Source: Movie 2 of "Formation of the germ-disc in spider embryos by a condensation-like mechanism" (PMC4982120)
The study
The author stains cell outlines in live and fixed embryos, tracks cells, and injects inhibitors of the cytoskeleton or of transcription, to ask how the germ-disc, from which the embryo body develops, is established.

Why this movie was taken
It is part of the basic description of normal development. One embryo from a laboratory stock, with no treatment stated, is filmed live in top view at room temperature. The paper describes this as bright-field imaging; it is greyscale, with no fluorescent marker. In such images of early embryos, nuclei with their attached cytoplasm are prominent among large yolk globules. There is a single panel, with the stage printed at upper left (st. 1 in the first frame, st. 8 in the last) and a clock in hours at lower right (0 h to 64 h). There are 197 frames, so about 20 min per frame if evenly spaced. No scale bar is visible.

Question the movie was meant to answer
What visible changes does the embryo go through from stage 1 to the end of stage 8, and when?

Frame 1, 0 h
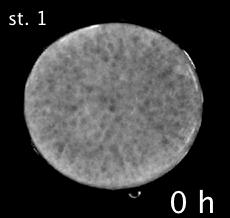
The egg is a yolk-packed sphere inside a thin egg membrane (chorion and vitelline layer), with only a little cytoplasm to build an embryo from. In this spider, other work shows that the first nuclei divide deep in the yolk, each in its own island of cytoplasm (an energid). The energids then travel outward on the cytoskeleton, and cell membranes partition the egg at about the 16-nucleus stage. Surface cells later concentrate on one side as the germ-disc, while the opposite side stays sparse and yolky. A cluster of internalised cells, the cumulus, then leaves the disc centre and breaks its radial symmetry, and the disc opens into a segmented germ band. This untreated embryo should supply the normal timetable against which cytoskeletal and transcription inhibition can be judged.

At 0 h, labelled stage 1, the embryo is still at this early cleavage phase. Its surface shows only fine, fairly even yolk mottling, with no regularly spaced pale cytoplasmic patches, no cell outlines and no denser pole. The nuclei are therefore probably still deep, hidden by yolk that scatters light, so neither their number nor their divisions can be read here. Nothing visible yet marks where the disc will form.

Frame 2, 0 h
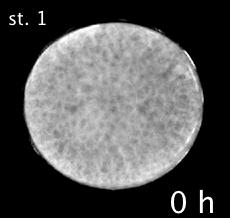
The embryo is still in early cleavage, and no nuclei with their cytoplasm have visibly reached the surface. The clock still reads 0 h, so under an hour has passed. The yolk mottling has partly rearranged: some darker patches keep their places while the finer texture between them differs. The outer yolk and cytoplasm therefore seem to shift locally, with no sign of a coherent flow toward one side. Energids dividing and moving below could jostle the yolk this way, but so could slow cortical contractions or a slight change of focus, and two frames cannot separate these.

The whole egg is paler, most noticeably near its margin. Because the change is so broad, it is more likely a change in illumination than cytoplasm gathering at the surface, which should appear as discrete, spaced patches. The egg keeps its outline, and there is still no sign of where the germ-disc will form.

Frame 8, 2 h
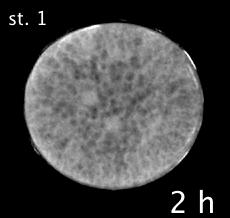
The first energids now seem to be nearing the surface. By 2 h two compact pale patches sit among darker, coarser yolk near the middle of the visible face, with a fainter possible third closer to the margin. Each is probably a nucleus in its island of yolk-free cytoplasm. They follow a broad, diffuse pale area off the centre, which shrank to a smaller spot and then blurred before the separate patches appeared. That would fit cytoplasm rising and an energid dividing, but the frames are too far apart to trace one patch into two.

Along the way, the yolk lined up transiently in streaks running inward from the margin. This order favours internal cytoskeletal activity over the focus change considered earlier; microtubules radiating from energids could align yolk this way, though none are visible here. No cell outlines have appeared, and so few patches cannot indicate where the germ-disc will form.

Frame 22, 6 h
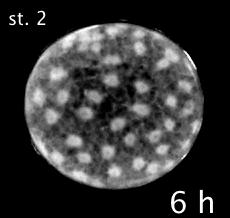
The embryo has brought its energids to the surface while they kept dividing nearly in step, and it is labelled stage 2 by 5 h. The two patches seen at 2 h spread out and each gave rise to two by 3 h, which confirms them as energids. Most visible patches then appeared as close pairs around 4 h, drew apart, and paired again near 6 h. The visible face went from a handful to more than 30, doubling roughly every one to two hours.

The patches have also become brighter and sharper against darker yolk, as expected when cytoplasm reaches the surface. Several now have a greyer core that is probably the nucleus. Sister patches separate and space themselves fairly evenly, perhaps because microtubule asters push neighbours apart. Other work would place membrane partitioning before this point, but no cell boundaries show here. Energids spread out to the margin with no denser pole, so the germ-disc side is still not apparent.

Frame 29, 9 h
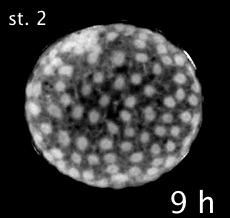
The embryo completes another round of nuclear division, roughly doubling the energids on the visible face to about 60 or more. Around 7 h, energids elongate, become two-lobed and split. Most have done so within a frame or two, but one near the centre and several toward one margin lag, so the cycles are only loosely synchronous. By 8 h the daughters have spread into an even array of smaller patches, which then barely moves to 9 h, with no new round clearly under way.

From about 8 h the embryo's edge turns scalloped, with bumps matching marginal energids. This probably means each energid now domes its own bit of surface, consistent with the membrane partitioning known from other work, although no boundaries are visible between patches.

At one part of the margin, an already crowded group has merged into a bright, nearly continuous mass. It could be early clustering or incompletely spaced sisters seen obliquely, so it does not yet identify the germ-disc.

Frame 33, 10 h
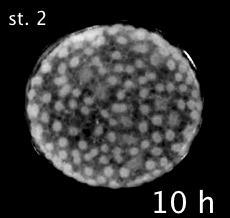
The embryo goes through another round of nuclear division, now clearly out of step. An energid first swells and blurs into the yolk, then within about 20 min resolves into two smaller, compact patches. The blurring probably marks mitosis, when the nuclear envelope breaks down and spindle and astral microtubules spread cytoplasm among the yolk granules; the cytoplasm then gathers round each daughter nucleus. The same blur-then-pair sequence at 2 h was therefore probably a division too.

Blurred, undivided and newly paired energids coexist throughout the hour, and several are still blurred at 10 h. Neighbours differ, with no clean wave across the face. Visible patches rise to perhaps 90–100, so the round is incomplete.

The bright marginal mass has thinned and partly resolved into separate patches, weakening the case for early germ-disc clustering. The embryo has drawn slightly away from its membrane there, and the scalloped edge has become finer as marginal units multiply. No cell boundaries or lasting denser pole are visible.

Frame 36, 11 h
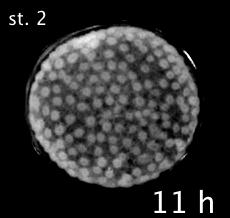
Most energids finish this division round and return to interphase. The broad blurred patches of 10 h resolve into pairs of smaller ones within about 20 min, and the daughters then spread into a fairly even array of roughly 110–130 on the visible face. Many now have a greyer core with a paler rim, probably a re-formed nucleus ringed by cytoplasm. A few, mainly on one side of the face, are still stretched or blurred at 11 h, so the loss of synchrony persists. Each round also yields smaller units, as expected when cleavage subdivides the egg without growth.

The embryo has drawn in further from its membrane, opening a clear gap along one side. Fluid moving out into this space, or cortical contraction, could explain it.

The bright marginal mass beside that gap is continuous again, so its thinning at 10 h was not dispersal. Oblique viewing could still produce it, and the rest of the array shows no clear movement toward it.

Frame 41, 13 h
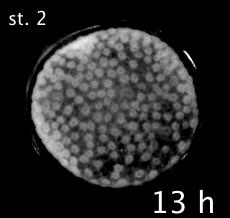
The surface energids, probably cells by now, begin to distribute unevenly, the first hint of polarity in this embryo. Units in the middle of the face drift slowly and steadily toward the side with the bright marginal mass, while dark yolk gaps widen along the opposite margin. This strengthens the case that the mass is real crowding, and it now looks smoother, with few separable units. Cytoskeleton-driven shifting of cells toward a future germ-disc would fit. However, the whole egg rolling inside its membrane could carry a sparser region into view, and the drift is small, so the disc side remains provisional.

Division continues cell by cell, without a shared round. Swollen, blurred units near the yolky margin resolve into smaller ones around 12 h, others beside the bright mass do so by 13 h, and one near the centre is blurred at 13 h. Most other units stay compact with a greyer, probably nuclear, core, so interphase seems longer and cycles have drifted apart. The visible count rises only modestly, to perhaps 150 or more.

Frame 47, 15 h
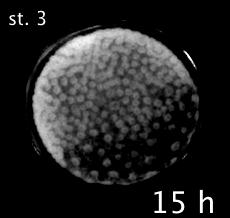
The embryo now visibly sorts its cells into a dense region and a sparse region, and the label changes to stage 3 late in hour 13. On the crowded side and through the middle of the face cells pack together, with the mean spacing between central neighbours falling by about a sixth from 13 to 15 h. Bare yolk on the other side grows from under a tenth to roughly a quarter of the visible face, and isolated cells there keep their wide spacing beyond a ragged frontier. The dense side is almost certainly the forming germ-disc, with its centre probably toward the crowded margin.

The stragglers do not stay put. They shift toward the crowded side nearly as far as central cells do, about a tenth of the embryo's width, so much of the visible movement is shared and fits the whole egg rolling inside its membrane. Rolling cannot by itself bring neighbours closer on one side only, so true convergence probably adds to it.

Cells probably pack by cytoskeletal contraction and stronger adhesion, though neither is visible. Division alone looks insufficient: swollen cells on the sparse side also divide around 14 h, yet that region empties. By 15 h some stragglers are small and angular, perhaps from division or changing yolk contacts.

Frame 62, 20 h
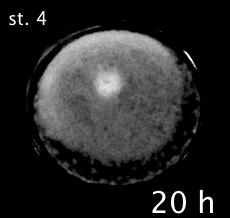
The embryo condenses its surface cells into a coherent germ-disc and thickens it at the centre, and the label reaches stage 4 by 20 h. At 15 h separate rounded cells packed the dense side. The yolk between them narrows to thin branching gaps by 17 h and is nearly gone by 19 h, leaving a fine-grained sheet. Tighter adhesion and contraction probably drive this, with divisions supplying smaller cells.

A compact bright mass appears in the crowded margin late in hour 15 and sharpens by 17 h. It is probably the primary thickening, a cluster of cells that in this spider ingresses at the future disc centre and leaves an indentation (PMC5574703). The small dark dimple near its middle from about 18 h may be that blastopore.

The shared drift of 13-15 h now reverses. The mass moves steadily into view, the near disc edge advances the same way and the side edges draw in, as if the whole embryo rolls back by roughly 30 degrees while the disc compacts. Another embryo of this study, filmed from the side, also turns its disc uppermost, perhaps because the yolk-heavy side sinks. The mass remains roughly central in the disc, so cumulus migration has not begun.

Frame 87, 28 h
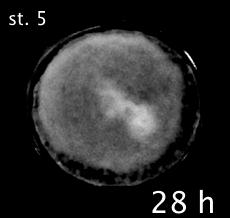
The embryo breaks its radial symmetry: the cumulus leaves the disc centre and heads toward one side of the rim. Until 24 h the mass drifts slowly with the advancing near edge, mostly a continued roll that brings nearly the whole disc into view. Its central dimple fades by 24 h, as expected if the blastopore closes once cells have internalised.

The label reaches stage 5 by 25 h as the mass broadens and becomes lopsided. By 27 h it has a rounded leading lump and a paler tail, and by 28 h a compact cumulus joined to the former centre by a thin, uneven trail. The mass now moves much farther than the disc edge, so this is real migration. The trail is probably other internalised cells, stretched out or left behind.

In this spider, cumulus cells crawl beneath the surface epithelium and secrete the BMP ligand Dpp, which specifies dorsal fate. This heading therefore probably marks the future dorsal side.

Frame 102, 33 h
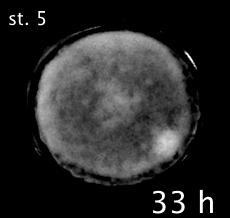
The cumulus crosses most of the remaining distance to the disc rim as a compact group. It keeps one heading at a fairly steady pace, and by 33 h lies almost at the edge. The rim moves outward much less, so the cumulus is still migrating relative to the disc. In this spider, actively crawling cumulus cells extend cytonemes beneath the epithelium; no such protrusions can be resolved here.

The trail thins and parts around 30–31 h, so the cells left at the centre do not follow. Their mass loosens into a branched, dimmer patch, and by 33 h small pale spots lie around it. Internalised cells are probably dispersing under the surface sheet. In this spider, cells taken in at the blastopore form central endoderm and the cumulus, whereas cells taken in near the rim form peripheral endoderm and mesoderm (PMC9535882), so those spreading from the centre are more likely endoderm. Epithelial thinning could also lessen the contrast.

The disc also covers more of the dark yolk margin, on opposite sides as well as at the near edge. That fits spreading of the sheet better than rolling alone. The disc has not opened and the label stays at stage 5.

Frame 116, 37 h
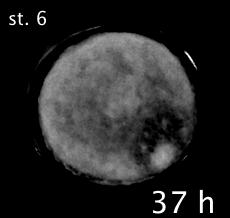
The germ-disc begins to open on its future dorsal side, and the label reaches stage 6 by 35 h. The cumulus slows to a small shift after about 34 h and stays compact near the rim, so its migration is essentially over. Between it and the disc centre, the embryo's covering thins over a patch that darkens gradually to 36 h, then by 37 h exposes coarse yolk dotted with isolated pale spots, probably scattered cells.

This is probably the dorsal field. In this spider, Dpp from the cumulus directs nearby epithelial cells toward an extraembryonic fate, and they flatten and spread over the yolk while embryonic cells shift ventrally. Local cell loss could also bare yolk, but no dying cells are evident. The opening's position beside the cumulus supports the dorsal heading inferred at 28 h.

Elsewhere the disc stays continuous and looks more even as the central patch fades further, consistent with internalised cells spreading beneath the sheet.

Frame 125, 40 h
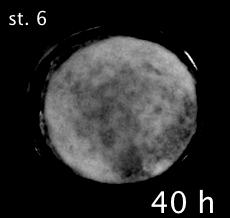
The embryo appears to turn its opening dorsal side away from view while cells may begin to fill the bared yolk. From about 38 h, the pale former disc centre, the dark opening and the cumulus all shift the same way, toward the dorsal margin. By 40 h a thin rim of yolk with pale flecks, probably scattered extraembryonic cells, also comes into view at the opposite margin. Rolling probably accounts for much of this, though a real shift of the disc centre as the germ-disc is remodelled could add to it. The cumulus looks increasingly flattened, as oblique viewing would make it; dispersal is possible but cannot be shown here.

The opening narrows to a crescent by 39 h. Fine pale texture then breaks it up, most clearly around 40 h, while yolk beside the cumulus stays darker. Cells may be spreading over or beneath the surface there, but foreshortening near the margin and overall brightening would also make the yolk look paler. The label remains stage 6, and no segments are visible.

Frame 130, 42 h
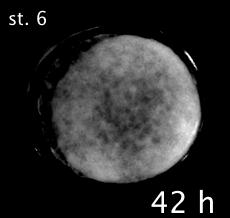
The embryo carries its opening dorsal side out of view, so the face now on show is mostly the rest of the germ disc as it becomes a germ band. The bared yolk narrows against the margin and is gone by late 41 h, as is the cumulus. The pale former disc centre, which in this spider becomes the caudal end, follows the same way and reaches the margin as a bright band by 42 h. The band probably reflects thick tissue seen obliquely, and perhaps crowding as a caudal lobe forms.

At the opposite margin a dark crescent widens steadily. It is not empty space: pale flecks dot it and a faint outline beyond them still follows the embryo's former edge, as around the disc at stages 4 and 5. It is therefore probably yolk with the sparse extraembryonic cells of the side facing away from the disc, now carried into view. Yolk leaving at one margin and entering at the other makes rolling the main cause, though cells rearranging toward the caudal end could contribute. Yolk shows as dark mottling through the central sheet, but no segments are visible.

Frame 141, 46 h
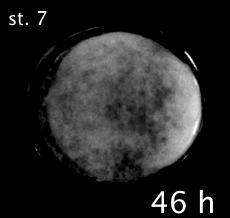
The germ disc is now being remodelled into a germ band, and the label reaches stage 7 late in hour 42. The pale caudal tissue at the margin becomes a broader, smoother zone with a clearer inner border against the mottled sheet, and the embryo's outline flattens beside it. This fits cells packing into a caudal lobe, the source of posterior segments in this spider, though oblique viewing still brightens its edge.

On one flank, between the caudal tissue and the rest of the band, coarse dark yolk appears slowly at the margin around 44 h. It then enlarges into a patch by 46 h. This is probably the dorsal field widening as embryonic cells shift ventrally and the remaining covering thins. The roll has by now almost stopped, so rotation toward the caudal side is unlikely to explain much of it.

At the margin opposite the caudal tissue the embryonic edge advances over the fleck-dotted yolk, and the dark crescent shrinks by about half by 46 h. With so little rotation left, this fits the future head side of the sheet spreading over sparsely covered yolk. No segments are resolved.

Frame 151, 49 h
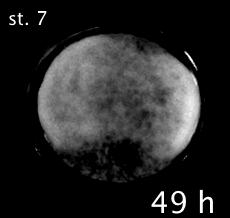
The embryo is shaping its germ disc into a germ band, with an embryonic sheet that is retreating from the widening dorsal field. The yolk patch on one flank spreads steadily along the margin toward the non-caudal end. By 48–49 h it is a broad area holding scattered pale flecks, probably thin extraembryonic cells and their nuclei, against a sharper embryonic border. A smaller dark notch deepens on the opposite flank. Yolk appearing on both flanks at once cannot come from a one-way roll about the long axis. The central mottling drifts slightly away from the caudal tissue, so the embryo is also rolling back a little, toward its caudal end coming into view.

The non-caudal end, probably the future head, finishes covering the yolk crescent at its margin by about 48 h and gains a smooth, paler rim. The slight roll back helps carry that yolk away, but spreading of the sheet began before it. By 49 h the outline there starts to push outward into the space under the membrane. Together with the retreating flank, this fits cells converging ventrally and lengthening the band; yolk redistribution could also push that end outward. Stripes or segments are still not clear.

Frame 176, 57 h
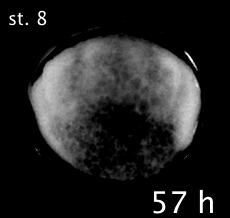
The embryo establishes a germ band, with thick tissue at the head and caudal ends joined by a thinner trunk, and the stage 8 label appears late in hour 49. From 50 to 55 h yolk is exposed on both flanks at once, with almost no rotation, so much of the band's narrowing is probably real; embryonic cells are still converging ventrally. The head end, evenly grey at 49 h, becomes a bright cap with a clear inner border by 53–55 h, consistent with cells packing into a thicker head region. Its outline then turns angular as it presses toward the membrane.

By 54–55 h faint pale and dark bands cross the trunk, the first plausible sign of segments, and they persist to 57 h. They appear while the trunk still faces the viewer, so oblique viewing does not explain them. In this spider, stripes form by repeated splitting in the head, appear together in the thorax and arise from repeated waves in the opisthosoma (PMC11206446); no expression is visible here.

After 55 h one flank's yolk disappears while the other's expands toward mid-face, so the embryo is now probably also rolling about its long axis, exaggerating the dorsal opening.

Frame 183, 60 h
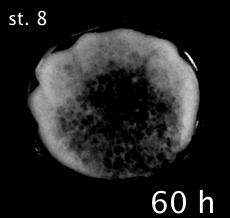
The embryo keeps rolling about its long axis, so its dorsal side now faces us, while relief appears in the germ band. A rounded yolk globule visible through the trunk, the band's inner border and a pale fleck on the yolk all move the same way at a steady pace, away from the opposite flank. As pale tissue enters along that flank by 59–60 h, the yolk becomes ringed by embryo on most sides. Most of this apparent dorsal widening is therefore rotation, though continued ventral convergence could add to it.

The trunk's faint cross-bands are lost as it turns toward the margin, but from about 58 h its smooth outline becomes lobed, and a notch near the head deepens. These lobes are probably segments or early limb-bearing regions thickening between furrows, now seen in profile. That supports the segmentation suspected at 57 h, although turning the band edge-on also exaggerates relief.

Over the exposed yolk, a pale mesh outlines the globules, probably thin extraembryonic cells and residual cytoplasm.

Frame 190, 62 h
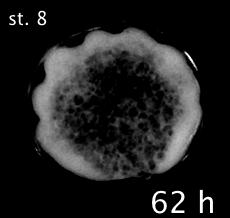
The embryo completes most of its turn, so the germ band now lies almost entirely in profile around the dorsal yolk, with its two ends facing each other across a narrow gap. The broad pale trunk tissue slides to the margin quickly during hour 60; after 61 h the ring holds its position much better.

The trunk's lobed outline comes into view with that fast turn. By the end of hour 60 five furrows already separate about six fairly evenly spaced bulges, and they deepen only a little by 62 h, mainly at the head-ward end. Profile viewing therefore explains much of why the relief appears so suddenly, but the regular bulges persist once the turn slows, so they are real structures. They are probably segments. Across spiders, stage 8 is a segmented germ band before appendages grow out (PMC7128004), so limb buds are less likely, although early limb swelling cannot be ruled out here.

The end facing the smoother, probably head, tissue keeps creeping along the margin and is likely the caudal lobe. Its advance fits germ-band elongation by added posterior segments and cell rearrangement, although residual roll contributes, especially early on.

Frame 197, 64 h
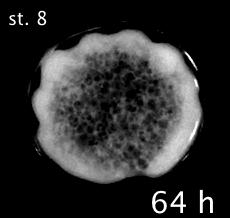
The embryo lengthens its germ band at the end of stage 8, nearly bringing its probable caudal lobe to its head. The caudal tip creeps steadily along the margin, while the head end and, late on, the furrows midway along the band shift slightly the opposite way. Simple rotation in the viewing plane would carry all of them the same way, so this supports real elongation, probably by segment addition and cell rearrangement. The gap between the ends shrinks to a notch, although a slight tilt could bring more of either end into view.

One shallow furrow between the lobed trunk and the caudal tissue deepens modestly, while the older furrows change little. This fits segment relief being added toward the caudal end, but no separate limb buds can be identified.

The dorsal yolk stays exposed, so dorsal closure has not begun. Its large globules give way to a finer, paler mesh; yolk rearrangement or spreading extraembryonic cells could contribute, though late overall brightening exaggerates it.

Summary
The spider embryo divides its nuclei within yolk, gathers the resulting cells into a germ-disc, breaks the disc's symmetry with a migrating cumulus, and reshapes it into a germ band. Energids (nuclei with their cytoplasm) appeared near the surface at about 2 h and multiplied nearly in step until 6 h, then increasingly out of step by 10 h. From 13 to 15 h, surface cells packed closer on one side while yolk was bared on the other, and by 20 h they formed a coherent disc with a bright, probably internalised, central mass. The cumulus left the centre around 27–28 h and neared the rim by 33 h. In this spider its Dpp signal specifies dorsal fate; here yolk was exposed beside it by 37 h, which fits a dorsal opening. The disc became a germ band from 43 to 57 h, probably through ventral convergence, although rolling complicates parts of that reading. Faint trunk bands appeared by 54–55 h, a lobed outline was in view by late hour 60, and the band's ends nearly met by 64 h, leaving dorsal yolk exposed.

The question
The movie answers the question clearly for the main sequence and partly for cell behaviour. The printed labels reached stage 2 at 5 h, stage 3 late in hour 13, stage 4 at 20 h, stage 5 at 25 h, stage 6 at 35 h, stage 7 late in hour 42 and stage 8 late in hour 49, lasting to 64 h. The frames show uniform yolk at 0 h, a field of energids at 10 h, disc condensation at 15–20 h, cumulus migration at 28–33 h, dorsal opening at 37 h, caudal thickening at 46 h and a lobed band at 60–64 h. Membrane partitioning, internalisation and cell identities are not resolved. The embryo rolls at least four times: toward the crowded side at 13–15 h, back at 15–24 h, toward the dorsal side at 38–42 h and about its long axis from 55 h. This limits the reading of opening and convergence, and one embryo cannot show variability in timing.

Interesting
First, neighbouring units lost division synchrony without a clean wave, clearly by 10 h and before obvious crowding. Membranes are thought to separate the units earlier, by about 16 nuclei (PMC7082966), while divisions here still looked nearly in step, so separation alone may not explain it; zygotic control could. In the study's transcription-blocked embryo the cells stayed an evenly spaced array and never crowded, but its division timing was not measured. I am confident of the asynchrony but not its cause. Live nuclear and membrane markers, with transcription inhibited, would test both.

Second, as the disc gathered at 13–15 h, a few cells remained widely spaced on bare yolk and some still divided. They drifted nearly as far as central cells, so they were not simply left standing; what differed was that they did not pack together. They could be less adhesive or contractile, or already different in fate. Confidence is moderate because rolling carries all cells; single-cell lineage tracking and myosin or adhesion imaging would help.

Third, the cumulus parted from its trail at 30–31 h while the mass left at the centre loosened and faded. Two internalised populations may differ in motility or fate. I am fairly sure of the parting, less so of dispersal, since thinning of the epithelium could lower contrast. Photoconverting each group and staining for endoderm and mesoderm markers would test this.

